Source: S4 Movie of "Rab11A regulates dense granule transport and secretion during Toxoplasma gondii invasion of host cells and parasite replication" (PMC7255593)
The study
The authors use antibody staining, live imaging and an inducible inactive form of Rab11A to ask what this protein does in the parasite, both while it replicates inside a host cell vacuole and while it is outside cells.

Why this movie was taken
It is part of the basic description of where Rab11A is in living parasites. The tachyzoites (RHΔKu80 background) are replicating inside host cells (human foreskin fibroblast cultures) and express wild-type Rab11A fused to mCherry, with its level controlled by the inducer Shield-1. No inhibitor is mentioned. The caption describes a red signal in a left panel, but the frames show a single greyscale panel, presumably the mCherry channel, so bright signal is taken to be Rab11A. Spinning-disk confocal with a super-resolution module. The printed clock runs from 0 to 120 s over 121 frames, about 1 s per frame; the caption gives 2 frames per second. No scale bar is visible.

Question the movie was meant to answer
Where is Rab11A signal found in replicating parasites, and does its position, shape or brightness change over time?

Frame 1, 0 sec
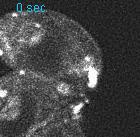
These Toxoplasma tachyzoites live inside a vacuole within a fibroblast, where they multiply by building daughters within the mother cell, though no daughter is visible in this view. Rab11A is a molecular switch: bound to GTP it sits on membranes and recruits effectors such as motors and tethers, and after GTP hydrolysis it can be returned to the cytosol. In other eukaryotes Rab11 directs vesicles from the Golgi and recycling endosomes to the cell surface, and in Toxoplasma a GDP-locked Rab11A blocks completion of daughter-cell division (PMC2622761). The movie asks where the wild-type fusion resides and whether its compartments move or remodel within two minutes.

At the start, Rab11A is divided between a dim cytosolic pool that fills at least three closely packed parasites and much denser membrane-associated pools. The largest is an elongated accumulation at one end of a parasite. A smaller one marks the end of a second parasite, which I call the neighbour, and a middle parasite wedged between them holds a ring-like patch. Small puncta nearby could be vesicles.

In the large pool's parasite, a dark nucleus separates the pool from a speckled patch and a straight rod of Rab11A, probably Golgi or endosome-like membranes. The Golgi lies beside the nucleus on its apical side (PMC7880465), so if that patch is Golgi, the pool is basal; no polarity marker confirms this. Overexpressed wild-type Rab11A partly gathers on endosome-associated membranes (PMC2622761), so Shield-1-driven expression may enlarge these pools.

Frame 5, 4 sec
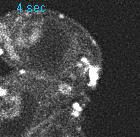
The Rab11A compartments remodel within seconds while the parasites themselves stay still. In the neighbouring parasite, the smaller end accumulation changes from a slanted rod to a branched form after one second and to two touching lobes by 4 s. Such folding or splitting suggests a flexible tubule or vesicle cluster rather than a rigid body, though tilting through the optical section could contribute. The largest pool keeps its place, but the haze beside it gives way to distinct lobes, some apparently connected to it. These could be carriers budding, docking or gathering, and the frames do not give a direction.

Rab11A puncta also come and go at the parasite periphery. One appears by 2 s and brightens while an earlier one is still present, so they are separate; an elongated spot appears farther along at 4 s. They are probably vesicles arriving near the surface or entering focus; fusion is not shown. In Toxoplasma, other secretory vesicles move on actin with myosin F, a plausible driver here. By contrast, the ring-like patch and the punctum at the boundary between parasites barely move.

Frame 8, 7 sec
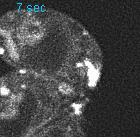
Rab11A membranes at the parasite end keep exchanging contacts rather than simply growing. Beside the largest pool, the lobe nearly detached at 5 s is joined to it by a thick arm from 6 s, while a smaller punctum stands separate and stays close by. This fits a carrier or tubule docking or merging, but membranes overlapping within the optical section would look similar. The pool's hooked base has also rounded off by 7 s. The neighbour's two lobes become one branched body at 6 s and hold that form, favouring a flexible cluster.

At the periphery, Rab11A spots shift along the surface. The two seen at 4 s draw closer by 5 s, and only one is clear at 6 and 7 s. They may have met, or one may have left focus, so I cannot assign a single track. Lateral movement suggests transport beneath the membrane, probably motor-driven. A new punctum appears deeper in the vacuole by 6 s and sharpens, while the ring-like patch and boundary punctum stay put.

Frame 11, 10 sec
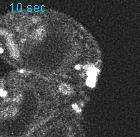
Rab11A carriers seem to move inward from the parasite surface as well as along it. The peripheral spot brightens at 8 s slightly beneath the edge, and at 9 s a punctum lies deeper, with a fainter spot still at the surface; neither is clear at 10 s. One vesicle may have travelled inward, perhaps on a motor, while another stayed or split off. Two unrelated vesicles crossing the focal plane would look the same, and loss of signal does not show fusion.

At the large pool, Rab11A membranes draw in the slanted arm by 8 s, extend a short lobe toward the adjacent punctum at 9 s, and are compact by 10 s. That punctum rounds up but stays distinct, so contact has not led to visible merging. The neighbour's branched body returns to a slanted, two-lobed rod, supporting reversible flexing.

The deep punctum disappears by 8 s, and the diffuse upper patch loses its ring-like outline, either by membrane rearrangement or a focus shift. The boundary punctum and the other ring-like patch persist, so mobility differs among Rab11A compartments.

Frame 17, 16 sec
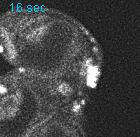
Rab11A membranes at the large pool now reach out and then withdraw, and the neighbouring punctum is lost as they do so. The punctum dims by 12 s, and at 13 s a thin, curved arm runs from the pool to about where it lay. The arm is broken by 14 s and mostly gone by 15 s, leaving a short lobe and haze at 16 s. The shape and speed suggest a flexible tubule that captured the carrier or formed from it, so merging is now more plausible than at 10 s. A carrier leaving focus behind an unrelated tubule remains possible.

The neighbour's rod compacts by 12 to 14 s, then lengthens, and a small punctum stands apart at 16 s, probably a carrier splitting off. Along the parasite surface, Rab11A spots change position almost every second and form a row of three by 16 s, consistent with vesicles moving beneath the membrane, though individual tracks cannot be linked. The lower ring-like patch and boundary punctum again stay put.

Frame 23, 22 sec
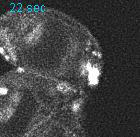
Rab11A carriers now gather just above the large pool while the pool reaches toward them. Its upper lobe fades by 17 s, and at 18 s a distinct punctum stands about where the lobe pointed, perhaps a carrier pinched from it. The punctum holds nearly still through 20 s as the pool regrows a short, forked extension, then can no longer be identified at 21 s as several small spots appear. By 22 s a pair lies near the surface with fainter ones deeper, and the row farther along is gone. Vesicles may be converging on the pool, but splitting or new arrivals in focus would look similar.

The neighbour's small punctum rejoins its rod at 17 s, so it had probably not fully split off at 16 s.

Beside the lower ring-like patch, a small Rab11A punctum appears at 19 s and stays close, possibly a carrier budding from a Golgi- or endosome-like membrane or docking there. Another appears along the opposite parasite's edge by 21 s, while the boundary punctum remains anchored.

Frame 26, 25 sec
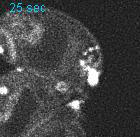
Rab11A membrane at the large pool extends a tubule-like arm toward the cell interior. The lobe lengthens and gains a rounded tip by 23 s, slants inward at 24 s, and by 25 s is a beaded arm ending in a distinct punctum on a thin bridge. A tubule narrowing before it releases a carrier fits this sequence best, but no separation is seen, and a vesicle docking at the arm's tip is possible. The pool's base barely changes, so the remodelling is local.

Nearby, the pair of puncta moves slightly toward the pool at 23 s, is down to one clear spot at 24 s, and gives way to a row of three running inward from the surface at 25 s. These are probably vesicles on a shared path, perhaps actin, but I cannot link them.

The neighbour's accumulation, dim at 22 s, brightens and becomes pointed, by gathering membrane or returning to focus. The punctum beside the lower ring-like patch is lost by 25 s, so it was transient; the boundary punctum stays anchored.

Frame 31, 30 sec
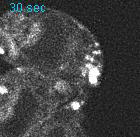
Rab11A tubule breakup at the large pool now looks likely. The beaded arm seen at 25 s stays attached and reaches farther into the parasite by 26 s, then forms a continuous stalk with a hooked tip at 27 s. At 28 s the stalk thins to haze below a tip punctum, and by 29 s a pair of puncta lies beyond a dark gap while the pool's end shortens to a point. This order favours a tubule pinching into carriers over a vesicle docking, although part of the arm could have tilted out of focus.

The pair stays near the pool at 30 s, in a loose trail of spots leading to the surface. Rab11A also appears as elongated spots farther along the parasite edge from 28 s, probably vesicles moving beneath the membrane; their origin is unclear and no fusion is shown.

The neighbour's accumulation goes from a slanted rod to a compact body by 29 s, again flexing reversibly. The lower ring-like patch blurs without moving, while the boundary punctum remains anchored.

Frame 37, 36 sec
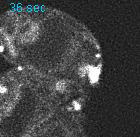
Rab11A carriers near the large pool now seem to return to it. From 32 s, two puncta stand apart from it, one toward the surface and one on its inner side. They draw closer to each other and to the pool by 34 s, and one touches its top at 35 s. By 36 s neither is distinct, and the pool has a broader top with a hazy inner flank and a short arm to the parasite edge. The stepwise approach favours docking, perhaps fusion, so carriers possibly released at 28 to 29 s may be recaptured; focal drift could still hide them.

A smaller Rab11A punctum sits beside the pool's inner base from 31 to 33 s, then shifts inward at 34 and 35 s and is lost at 36 s. It moves toward the lower ring-like patch, but that patch appears to lie in the middle parasite, across the dark gap that bounds the pool's cell. The punctum more likely follows the shared border than delivers to that patch. Toxoplasma parasites in one vacuole can exchange vesicles along actin-lined connections (PMC5375643), so passage between cells is possible, but none is shown.

The neighbour's body stays compact until 33 s, then becomes a slanted rod with a faint side spot. The boundary punctum remains anchored.

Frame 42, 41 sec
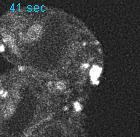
Rab11A membrane gathered on the pool's inner flank now condenses and separates, so docking there, if it occurred, was followed by release. The haze seen at 36 s sharpens by 38 s into an arm from the pool's inner corner, gains a bright tip at 39 s, thins at its neck at 40 s, and by 41 s is a distinct body across a dark gap. This repeats the tubule breakup inferred at 28 to 29 s and is probably a carrier pinching off, though a thin bridge could lie out of focus. Meanwhile a small lobe brightens at the pool's base from 38 s, by outgrowth or docking.

A surface punctum nears the pool at 37 s and is gone at 38 s, consistent with docking or focus loss. New Rab11A spots appear farther along the edge and well inside it by 40 to 41 s. The neighbour's body elongates, and a separate punctum stands beside it at 41 s. The boundary punctum dims and spreads but holds its position, so it is anchored without being constant in brightness.

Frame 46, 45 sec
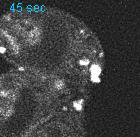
Rab11A membrane that broke from the large pool at 41 s stays a separate carrier, which strengthens the pinching-off reading. It brightens and stretches into a slanted rod by 43 s, its outer end bending close to the pool's top, then swings to lie flatter by 45 s with a dark gap still between them. It is probably a flexible tubular carrier held nearby, perhaps by a tether or motor. Its brightening could mean gathered membrane or a return to focus.

Vesicles probably travel both ways. One Rab11A spot creeps along the edge toward the pool from 42 to 45 s, in steps small enough to follow as one vesicle. Another, well inside the edge, barely shifts until 44 s, and a spot lies much farther from the pool at 45 s; that larger step makes its identity uncertain.

The neighbour's body becomes mottled and spread at 42 to 43 s, then condenses into a branched form, while its side punctum stays separate. The boundary punctum sharpens again in place, so its dimming was temporary.

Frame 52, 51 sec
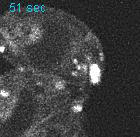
The detached Rab11A carrier now appears to break into smaller vesicles. It compacts at 46 s, stretches into a thin rod at 47 s, and bends into two unequal parts at 48 s. Its signal then fades to one main punctum, with a faint arm reaching inward at 50 s, and several small spots occupy the area by 51 s. A tubule dividing fits this order, but tilting out of focus or new vesicles arriving could account for the lost brightness and extra spots.

The large pool grows a tapered tip and a short arm toward the surface by 48 s, then withdraws both and is smooth and compact at 51 s, so not every extension releases a carrier. Spots form a row along the edge at 47 s and a pair just above the pool at 51 s, probably vesicles passing beneath the membrane.

The neighbour's side punctum is lost by 47 s and its branched body compacts, with haze beside it. The boundary punctum fades again in place.

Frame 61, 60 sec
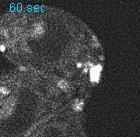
Rab11A carriers regroup beside the large pool instead of dispersing. The several spots left at 51 s give way to a speckled arc at 52 s, then to two main puncta by 54 s, which sharpen and hold nearly the same places through 58 s. By 60 s the outer one is round and bright while haze links the inner one to the pool. They are probably tethered there, so the breakup suggested at 51 s was either partly reversed or overstated by focus changes.

The pool also seems to gain membrane from the surface side. A thin arm joins it to an edge spot at 56 s, and a lobe at its outer corner becomes a broad shoulder by 58 to 60 s. Docking followed by merging is plausible, although the pool could have extended the arm itself, and a faint edge spot remains.

Across the nucleus from the pool, the straight Rab11A rod present since 0 s thins and by 60 s no longer stands out, while the patch beside it stays bright. Its membrane has probably dispersed or tilted out of the section, rather than only bleached.

The neighbour's body extends an inward arm at 56 to 57 s, then retracts it. Puncta flash up in the middle parasite at 52 to 54 s, probably vesicles crossing focus. The boundary punctum stays dim but anchored.

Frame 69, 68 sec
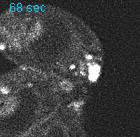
The carrier cluster beside the large pool now loosens: one Rab11A carrier leaves slowly inward while the membrane nearer the pool reorganises. The farther punctum stays distinct and shifts away from the pool in small steps, leaving a wider gap by 68 s, so it is less firmly tethered than I suggested at 60 s. Weak tethering or intermittent motor pulling would fit.

The inner punctum sharpens at 63 to 64 s, opens into a speckled arc at 65 s, and gives way by 67 s to several spots, including a new cluster nearer the surface that condenses into a bright punctum at 68 s. A tubule breaking into vesicles is plausible, but vesicles arriving from another focal plane could contribute. The pool's broad shoulder rounds off by 65 s, consistent with membrane being absorbed, though not proof of it.

The lower Rab11A patch regains a ring-like outline from 63 s without moving, by rearrangement or refocusing. The neighbour's body compacts by 65 s, then branches again.

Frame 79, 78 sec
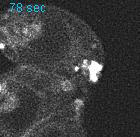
Rab11A carriers are drawn back against the large pool, so the slow inward departure I described at 68 s does not continue. The farther punctum hovers, then sits nearer the pool by 78 s, while the surface-side cluster splits at 70 s, shifts to the pool's inner flank, and touches or bridges to it from 73 s. Tethering with repeated docking fits, though complete fusion is not shown. The pool itself narrows below its middle from 75 s and broadens toward the surface, perhaps a tubule or bud forming, or separate membranes becoming resolved.

Rab11A spots lie progressively farther from the pool along the parasite edge from 70 to 73 s. One vesicle carried beneath the membrane by a motor is plausible, but the steps are large and unequal, so separate vesicles could look the same. Another small punctum nears the border facing the lower patch at 73 s and a spot lies back toward the pool by 75 s; the patch belongs to the middle parasite, and no delivery is seen.

The neighbour's body condenses by 70 s, stretches into two lobes by 75 s, then dims and spreads, again flexing or tilting out of focus. The boundary punctum fades in place.

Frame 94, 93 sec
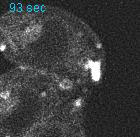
Rab11A carriers beside the large pool become fewer and lie closer to it, but they come and go within a second or two, so retention near the pool is clearer than fusion with it. The carriers line up in a row running inward from the pool at 80 s, leave one punctum beyond a hazy bridge at 83 s, and by 86 s lie only against the pool's inner corner. One distinct punctum stands there at 88 s, only haze at 90 s, then a sharp punctum across a dark gap again at 91 s. A held carrier moving through focus fits this, as does repeated docking and release. Meanwhile the pool's waist fills out into a compact oval, by absorbed membrane or by tilting. By 93 s a thick arm projects from that inner corner, either new outgrowth or the punctum joining it, while the base again stays put.

Rab11A spots reappear at two sites along the parasite edge at 88 s and keep changing position, probably vesicles beneath the membrane, but I cannot link them.

The neighbour's body recondenses by 90 to 93 s. In the middle parasite, a small punctum flickers almost in place from 80 s beside the dark nucleus, suggesting a held compartment, and the lower patch regains its ring-like outline without moving.

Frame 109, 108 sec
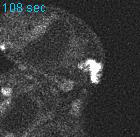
Rab11A membrane at the large pool extends in two directions while its base stays anchored, so the late arm seen at 93 s led to more remodelling. The inner arm thins by 96 s, and at 100 s the pool has both a thin arm reaching inward and a beaded one running to a spot at the parasite edge. The edge link is mostly gone by 103 s, when a punctum lies against the inner flank. By 106 s the punctum is no longer separate and the inner arm is thicker with a knobbed end, then hooked with a fainter tip at 108 s. Flexible tubules that capture or release carriers fit this, but direction and fusion remain unproven.

In the middle parasite, a bright punctum lies at new places at 98, 103 and 106 s, while at 103 s a fainter spot still marks the site held until 93 s. At least two Rab11A vesicles are therefore probably present there, one held and one moving or newly in focus. The neighbour's body condenses, then dims and spreads by 108 s. The lower patch loses its ring-like outline in place.

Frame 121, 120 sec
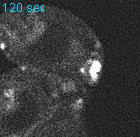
Rab11A membrane at the large pool's inner flank again resolves into a separate punctum, most simply a carrier pinching off an unstable tubule. The hooked arm seen at 108 s thins to a narrow bridge with a small tip by 110 s, reconnects more broadly at 114 s, and breaks into small spots by 116 s. At 118 s a lobe and fainter spots curve inward from the pool's top, and by 120 s one sharp punctum lies beyond faint haze, so a thin or out-of-focus link could remain. The pool shortens to a notched oval as its arm is lost.

Rab11A spots also flash up along the parasite edge and, at 110 s, as a pair in the middle parasite, probably vesicles crossing focus. The neighbour's accumulation remains changeable and has lost about half its starting signal. The parasite borders have lost about as much, so bleaching or focal drift may explain it. The boundary punctum fades and sharpens again in place.

Over two minutes, Rab11A thus marks anchored compartments whose edges and nearby vesicles remodel within seconds. Cargo, driving motor and fusion remain untested here.

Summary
Rab11A is a GTPase switch that, in other eukaryotes, directs vesicles from Golgi and recycling membranes to the cell surface. In these intravacuolar tachyzoites it occupies a dim cytosolic pool and dense membrane compartments, and the parasites barely move. At least three parasites are in view: one holds the largest compartment, a middle one holds the lower ring-like patch, and the neighbour holds a smaller end accumulation. The largest compartment stays at one parasite end for 120 s while its edges remodel within seconds. It extends tubule-like arms at 13, 25–27, 93–108 and 110–114 s, and puncta separate from it at about 29, 41 and 120 s, probably as pinched-off carriers. Other puncta approach or rejoin it at 32–36 and 70–90 s, which suggests tethering and docking; one is distinct again at 91 s, so fusion is unproven. Edge spots change position from second to second and become sparser in the second minute; only the 42–45 s spot can be followed with some confidence. The neighbour's accumulation repeatedly bends, splits and condenses. A straight rod across the nucleus from the pool fades by 60 s, while the patch beside it persists. A punctum between parasites and the interior patches hold their places. I see no daughter bud.

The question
Partly answered. Rab11A is found in the cytosol, in dense accumulations at parasite ends, in interior patches and a rod, and in puncta near the surface and deeper inside (0, 16 and 41 s). Position and shape clearly change: edge spots form a row at 16 s, a body separates from the pool by 41 s, several carriers surround it at 68 s, and one remains at 120 s. The main compartments stay in place, except for the lost rod. Brightness declines overall: the cytosol beside the pool loses about a fifth of its signal, but the parasite borders, the ring-like patch, the neighbour's accumulation and the boundary punctum each lose about half. Bleaching and focal drift can account for much of this, and the large pool is saturated. If the patch beside the nucleus is Golgi, which in Toxoplasma lies apical to the nucleus (PMC7880465), the large pool is basal; this needs a marker. Compartment identity and true fusion or fission remain unresolved.

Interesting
First, the large pool seems to release and retake carriers locally, as if it were a sorting or recycling station (25–45 and 70–93 s). I am moderately confident of the exchange but unsure of fusion. Actin may drive it: in the paper's cytochalasin D movie the Rab11A pattern changes more slowly (correlation over 4 s of 0.81, against 0.58–0.68 in this and two untreated movies), although fields and image noise differ. Fast volumetric imaging with photoactivated Rab11A would test the exchange, and acute actin disruption in the same vacuole would test the driver.

Second, the end accumulations lie close together where three parasites meet. If these ends are basal, Rab11A carriers might serve the residual body and its connections, through which parasites can exchange vesicles (PMC5375643). Confidence is low, because no carrier is seen crossing. Pole and residual-body markers with photobleaching of one parasite would test it.

Third, the boundary punctum dims and recovers in place (39–46 s) on top of a slow overall decline. It could be a site where Rab11A cycles on and off membrane, but small focus shifts would look the same. Confidence is low. A reference membrane dye and photobleaching recovery would help.

